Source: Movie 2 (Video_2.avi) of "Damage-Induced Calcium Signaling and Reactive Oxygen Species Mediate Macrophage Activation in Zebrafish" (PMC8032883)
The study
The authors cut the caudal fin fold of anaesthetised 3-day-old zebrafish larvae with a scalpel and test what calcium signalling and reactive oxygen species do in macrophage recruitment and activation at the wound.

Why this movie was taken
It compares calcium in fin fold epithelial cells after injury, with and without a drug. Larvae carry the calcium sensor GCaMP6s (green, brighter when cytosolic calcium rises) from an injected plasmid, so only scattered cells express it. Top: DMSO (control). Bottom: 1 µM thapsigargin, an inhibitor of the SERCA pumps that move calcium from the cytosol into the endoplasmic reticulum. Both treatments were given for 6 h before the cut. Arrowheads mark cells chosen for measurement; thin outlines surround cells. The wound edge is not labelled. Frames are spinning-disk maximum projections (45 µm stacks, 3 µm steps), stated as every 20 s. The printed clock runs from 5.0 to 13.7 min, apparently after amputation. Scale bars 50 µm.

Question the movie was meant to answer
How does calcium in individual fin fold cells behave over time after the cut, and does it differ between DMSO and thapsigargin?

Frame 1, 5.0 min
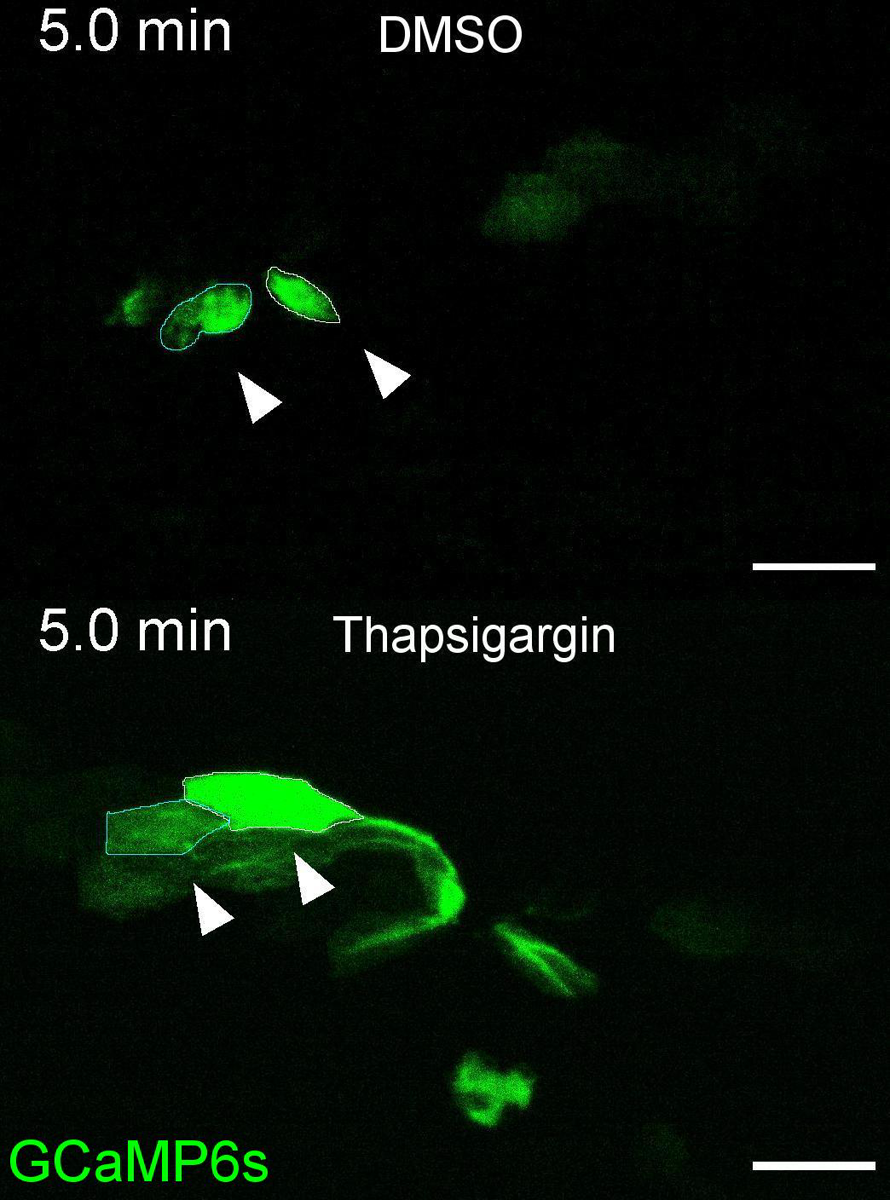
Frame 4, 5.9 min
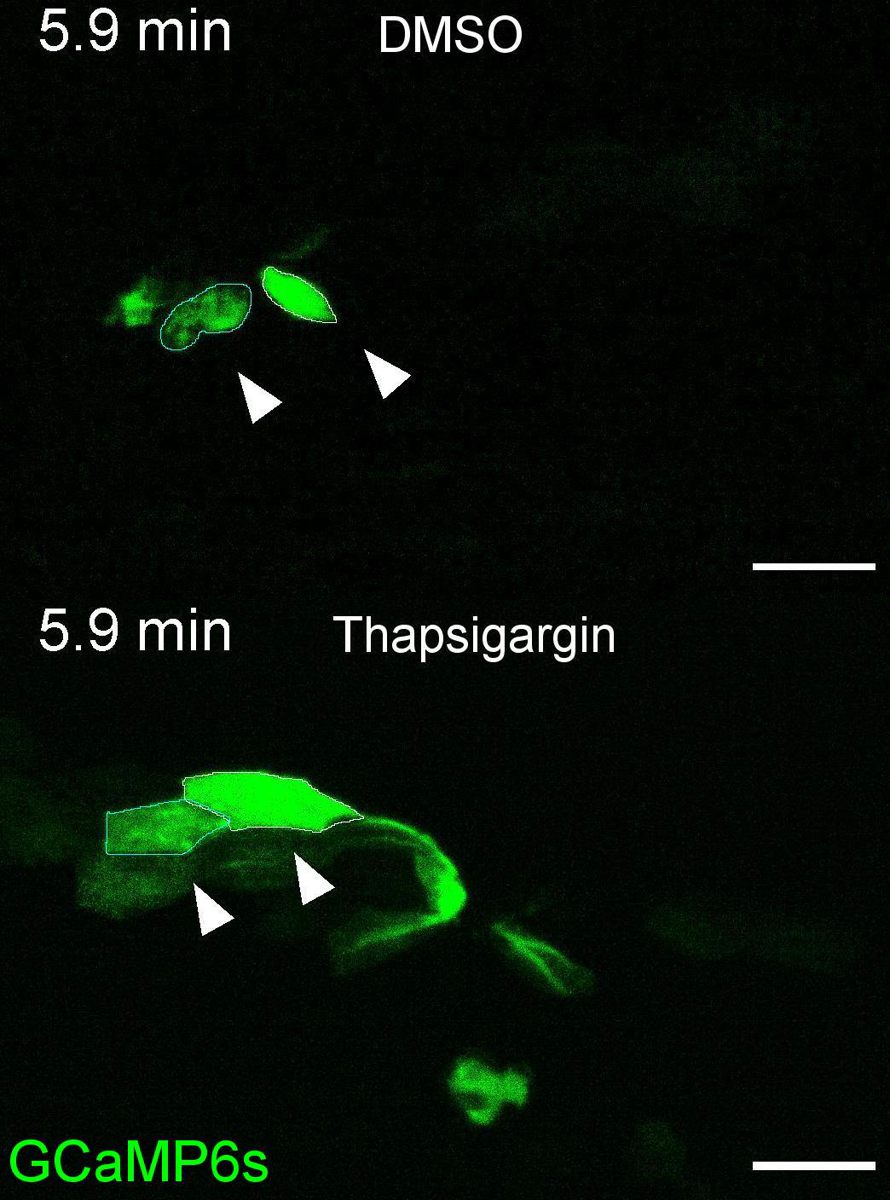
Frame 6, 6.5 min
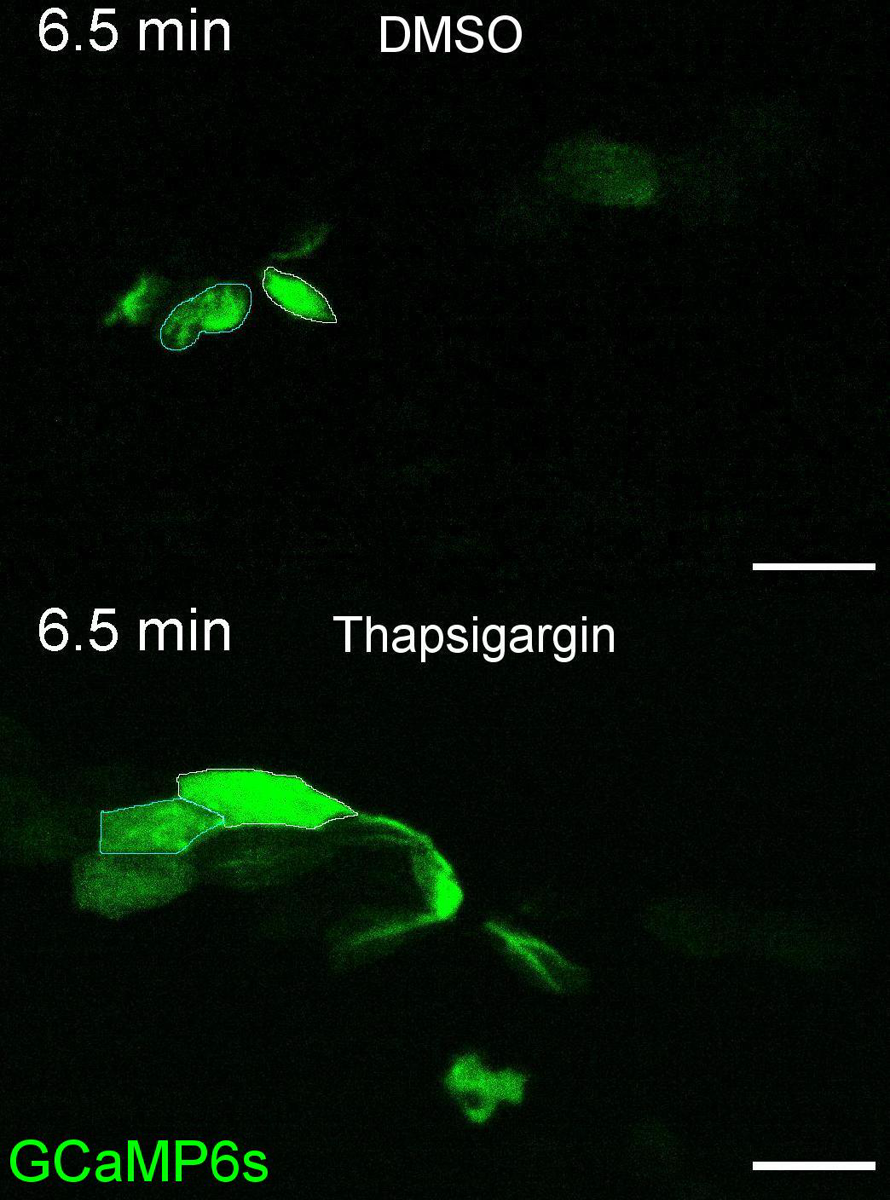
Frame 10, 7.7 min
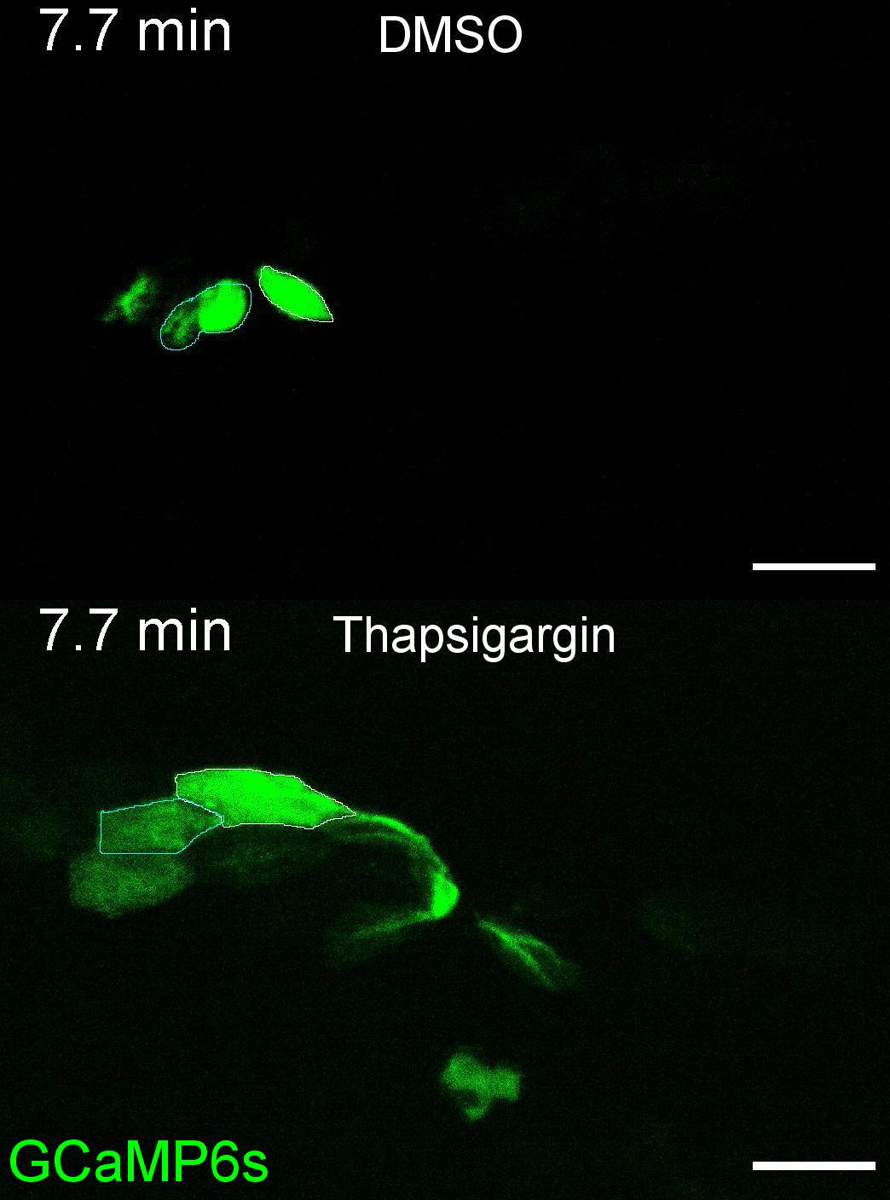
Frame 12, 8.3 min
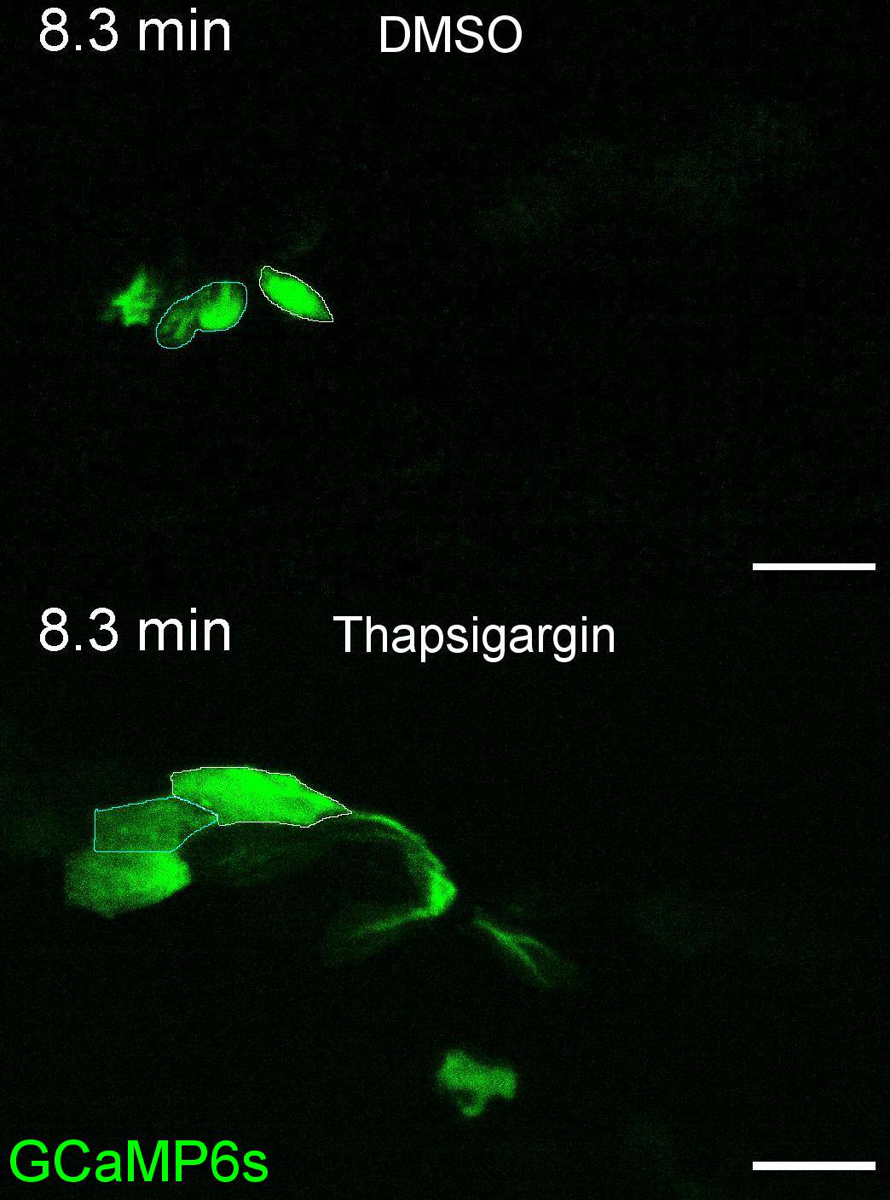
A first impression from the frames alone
The measured cells differ in size and shape between conditions, so cell type may explain part of the dynamics. Seen: the DMSO marked cells are small spindle or oval profiles next to a star-shaped cell. The thapsigargin marked cells are large, flat polygons. The DMSO cells that resemble the treated ones are the distant dim polygons, which give isolated or sparse flares (frames 23-27) and not the spindle cell's repeated saturating pulses. Known: the fin fold has several epithelial layers and also other small cell types, and mosaic plasmid expression can label any of them. Inference: frequent pulsing may belong to a small cell class or a deeper layer, not to having functional SERCA. Stretch or distance from the wound could also differ.

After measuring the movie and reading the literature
Calcium drug test compared differently shaped cells
The two control cells chosen to show calcium pulsing are a small spindle and an oval while the two drug-treated ones are large flat cells, but with one larva per condition and no cell markers the movie cannot say how much of the difference comes from cell type, and a drug difference remains.

What cannot be tested comes first. The movie has no cell-type or layer marker, no visible wound edge, no reference colour, no uncut control and one larva per condition. The cause of the difference between panels is therefore open.

What is seen is plain. Both measured control cells are small profiles, a spindle about 35 by 14 µm and an oval about 44 by 20 µm that encloses two units; both measured treated cells are polygons of about 720 and 1,040 µm². Four unmarked control polygons, 539-904 µm², are the better match.

With drift corrected and one peak rule for all, the five small control units gave 15 events, four control polygons 5, five treated polygons 3 and two other treated cells 1. This points towards small cells pulsing more often, but does not establish it: p is 0.08-0.45 once the dim lobe, which I had first left out, is included. It also speaks against the stronger reading that the pump is irrelevant. Pooled control cells exceed pooled treated cells at every threshold (p=0.003-0.03). Matched polygons are not separable by count at four thresholds and are at two. Their relative flare size differs, 1.5-25.6 in control against 0.4-2.3 in treated, though sizes in gray levels overlap. Higher resting signal in treated cells could be calcium or sensor amount.

I tested whether treated flares could be hidden by adding real control flares to treated traces. Large ones would be found in six of seven treated traces, so frequent large flares are truly missing there. In treated cell 2, one of the two the authors measured, most would be missed in this saturated movie; the raw data may not be limited this way.

Three of five unmeasured treated cells do flare briefly, at frames 12, 15 and 24, while other treated cells show no sharp rise in the same frame. The paper says oscillations were 'efficiently blocked'. In this larva the block is incomplete; whether that holds for other larvae is unknown.

Figure S1 shows the shapes and plots two cells per condition, without a larva number for that panel. The passages read do not discuss the mismatch. Treated cell 1 rises early inside the authors' outline in the movie but not in S1D, which I cannot explain. The other movie has no calcium sensor.

The nearest paper, on cultured urothelium, already shows distinct calcium subpopulations and warns about small samples. What is left is a caveat about this comparison, not a new phenomenon. Marked layers at matched wound distance in several larvae would settle it.

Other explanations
1) Drug effect alone, shape irrelevant (about 25%). For: pooled 9 versus 7 cells differ; relative flare size in matched polygons differs; small-versus-large difference is weak. Against: 3 of 5 unmeasured treated cells flare, so the block is not complete.
2) Cell class alone, no drug effect (about 5%). For: matched event counts overlap (p=0.28-0.49 at four thresholds). Against: relative amplitude, pooled counts, p=0.04 at two thresholds.
3) Position, stretch or wound distance (about 10%). For: small cells cluster and polygons are 97-207 µm from the spindle; wound not visible. Untested.
4) Sensor level and display limits hide treated flares (about 5% as the whole account). Test run: real DMSO flares were added to treated traces. The two large ones are found in 22/22 and 23/23 placements in six of seven treated traces, so frequent large flares are absent there; but in treated cell 2 only 8/22 and 10/23, and the smaller frame 6 flare 0/23. Small flares are often missed in the other bright treated cells too.
5) Motion or focus: unlikely for the three treated flares, as other treated ROIs do not rise sharply in the same frame.

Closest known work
Nearest: PMC4387530 (passages opened): distinct subpopulations of calcium response among cultured urothelial cells, varying with wound proximity, and a warning about small cell samples. Same principle; there the cell population is homogeneous, here shapes differ. Left as new: only that this zebrafish comparison used unlike cells and that unmeasured treated cells flare.
PMC8032883 (source, opened): same cells and traces; the confound is not raised.
PMC7721437 (passages opened): mosaic GCaMP6f with nuclear reference in basal cells of wounded 3 dpf zebrafish, the control missing here; no pulse-rate comparison between layers in the passages read.
PMC3629559 (passages opened): thapsigargin reduced the wound calcium flash in Drosophila epidermis; consistent with partial block, different organism and signal.
PMC6764821 (passages opened): skin NaR ionocytes have Trpv6-dependent calcium; no pulses in the passages read.
PMC13206805 (abstract in a check, partial passages): repetitive calcium transients in wound macrophages; relevant only if the star-shaped cell is one, which is unproven.

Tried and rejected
Event rule of a check double-counted falling phases and missed the frame 12 flare; replaced by prominence. A check omitted the dim lobe, which favoured the size effect; rerun with it in a check. My earlier view that treated cell 1's early rise was an ROI error is withdrawn: the authors' own outline shows it in the movie. Earlier distance '150 µm or more' was wrong; it is 97-207 µm from the spindle. Earlier idea that polygons flare singly is dropped: two neighbours flare one frame apart. Frame 10 was interpolated in dim DMSO polygons.

